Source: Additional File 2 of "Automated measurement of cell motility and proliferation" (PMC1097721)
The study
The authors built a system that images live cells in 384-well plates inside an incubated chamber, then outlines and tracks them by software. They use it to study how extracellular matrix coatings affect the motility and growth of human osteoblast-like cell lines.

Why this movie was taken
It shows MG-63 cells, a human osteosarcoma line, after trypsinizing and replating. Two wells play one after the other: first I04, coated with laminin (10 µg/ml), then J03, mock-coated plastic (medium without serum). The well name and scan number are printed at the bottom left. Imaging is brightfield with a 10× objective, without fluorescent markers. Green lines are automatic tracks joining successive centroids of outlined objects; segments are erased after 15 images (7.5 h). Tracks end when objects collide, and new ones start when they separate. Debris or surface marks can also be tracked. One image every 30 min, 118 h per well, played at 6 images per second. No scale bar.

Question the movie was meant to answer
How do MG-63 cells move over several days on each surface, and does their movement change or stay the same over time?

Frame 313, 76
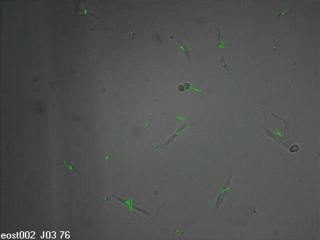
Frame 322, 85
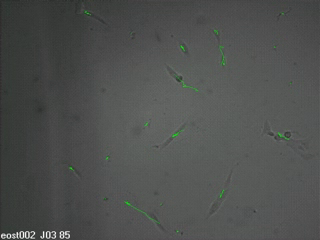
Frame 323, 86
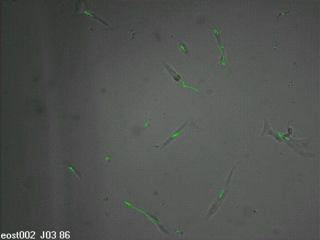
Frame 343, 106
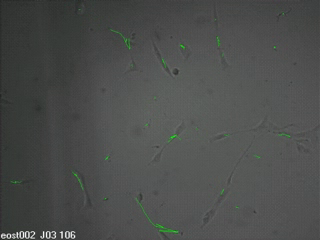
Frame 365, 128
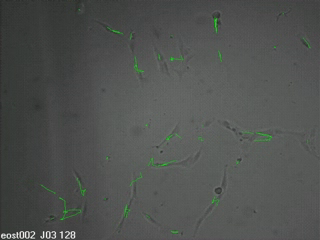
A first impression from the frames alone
Cell stays rounded about 18 h, breaks into small lobes, then at least part of it flattens and re-adheres. Seen: a compact body is present from scan 76, stays dark and round at 85, 86, 101 and 106, is small dark lobes around 112-114, and is followed by granular spreading material at 121-124. Known: prolonged mitotic arrest often ends in death or slippage, and blebbing with fragmentation usually suggests apoptosis. Inference: the partial re-spreading suggests that something survived, by late or multipolar division, slippage into a polyploid cell, or recovery from apoptosis-like fragmentation. In an aneuploid osteosarcoma line this would be a visible route to new karyotypes. The weak link is whether the spreading material comes from this body and not from the spindle next to it.

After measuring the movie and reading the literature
A cell stuck round for 18 hours re-spreads
One cancer cell stayed round for about 18 hours while nearby cells rounded and divided within an hour or two, then broke into lobes and appeared to flatten onto the dish rather than remain a dark remnant.

No test of DNA, cyclin or caspase is possible in this brightfield movie, so mitotic arrest, slippage and polyploidy are inferences. What can be tested is whether the round body persists, breaks up and gives rise to the spreading material.

Two objects sit side by side when the mock well starts and share an outline for a day and a half. At scans 74-76 both contract. One becomes two small bodies beside one larger body by scan 78, and the small pair flattens into the two-bulged spindle. The larger body stays round until scan 111, about 18 hours. Of six other roundings viewed nearby, five become two bodies in one or two frames; the sixth left the crop. A stalled mitosis is the simplest reading. Size supports it only weakly: 26-33 pixels overlaps both the mitotic and imperfect daughter measurements, and an earlier, unreliable radius measure was intermediate.

At scan 112 the sphere becomes several dark lobes in one 30-minute step. These partly regather, then fade into ruffled material with thin processes, and a flat sheet follows. Integrated darkness falls from about 690-790 before lobing to 174 at frame 356 and 23-85 at frames 364-371, leaving mainly one small remnant. The spindle remains intact in the images and its lower cell divides separately, so the first reader's named weak link is largely removed. A different doubt remains: an upper neighbour has a process beside the lobes and may add to the sheet.

Two comparison cells limit the claim. A second mock-well cell rounded with a partner, stayed rounded about 17 hours with a blebbing episode, lobed at frame 386 and was as dark 12 hours later. A laminin-well cell stayed rounded about 16 hours and lobed without clear re-spreading. Re-spreading is therefore one of three. They were found by eye, as the detector missed the focal cell; this is not a rate.

I favour abnormal mitotic exit by slippage or failed cleavage, at about 60%. Survival is uncertain: a dark body appears at the same patch at frame 394 and persists. New karyotypes are not shown.

The source paper passages read do not mention this, and Figures 2, 4-8, 16 and 17 summarise motility and growth. The nearest opened paper, PMC4562906, already reports drug-free mitotic arrest and slippage with surviving multinucleate cells, in Ras-expressing fibroblasts. What remains new is a single unlabelled example in MG-63.

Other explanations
(a) Multipolar division with two or more surviving daughters, about 12%: several lobes at f349, but they regather at f350-352 and no separate spread daughters are resolved.
(b) Daughter that failed to spread, or one product of a three-way division, about 13%: three bodies at f315 and overlapping sizes allow it; two objects at scan 1 and the visibly larger third body argue against.
(c) Apoptosis with fragments dispersing and the upper neighbour's daughter supplying the sheet, about 12%: a small remnant and close process fit; ruffled material with processes appearing in place, and the contrast with case 2, argue against.
(d) Recovery from executed apoptosis, about 2%: untested, no caspase marker.
(e) Splice, focus or compression artefact, about 1%: neighbours are continuous through f348-350.
Cause of the stall (chromosomal instability, culture or imaging stress) is untested. Mock coating is not established as a cause, as a long-rounded lobing cell also appears on laminin.

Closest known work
PMC4562906 (opened, passages) is nearest: fibroblasts with activated H-RasV12 undergo spontaneous prolonged mitotic arrest without a spindle drug, then slippage 'accompanied by vigorous cell movement', giving multinucleate cells that often survive days. Same: drug-free stall, violent exit, survival. Differs: engineered oncogene, nuclear marker, fibroblasts.
PMC2289843 (opened, passages): multipolar mitoses are longer and give unequal progeny. Differs: H2B-GFP HEK293 cells, about tens of minutes in the examples.
PMC3006339 (abstract; one passage): independent death and slippage pathways in drug-induced arrest. Differs: drugs.
PMC6170572, PMC5655817 (abstracts only): anastasis; needs caspase evidence.
No hit described this event in untreated MG-63 (title and abstract search only). What is left as new is one unlabelled example in another cell line.

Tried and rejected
Automated round-body detection missed the focal body as one long track, so it fails its positive control and gives no incidence. Radial-profile sizes often landed on neighbours and were dropped; a check gave the body a median half-radius of 2.65 px against 2.4 for daughters and 3.0-3.9 for most mitotic cells, i.e. intermediate, which does not favour my reading. The first attempt at the darkness curves printed nothing and was rerun; the planned spindle-darkness curve was not rerun, so spindle integrity rests on the images. Case 3 darkness is spoiled by green lines. Laminin f190-215 lies in a cluster; laminin f69-87 seems to be slow-spreading daughters, showing that long rounding alone does not prove mitotic arrest. Fate beyond f386 is lost to crowding.

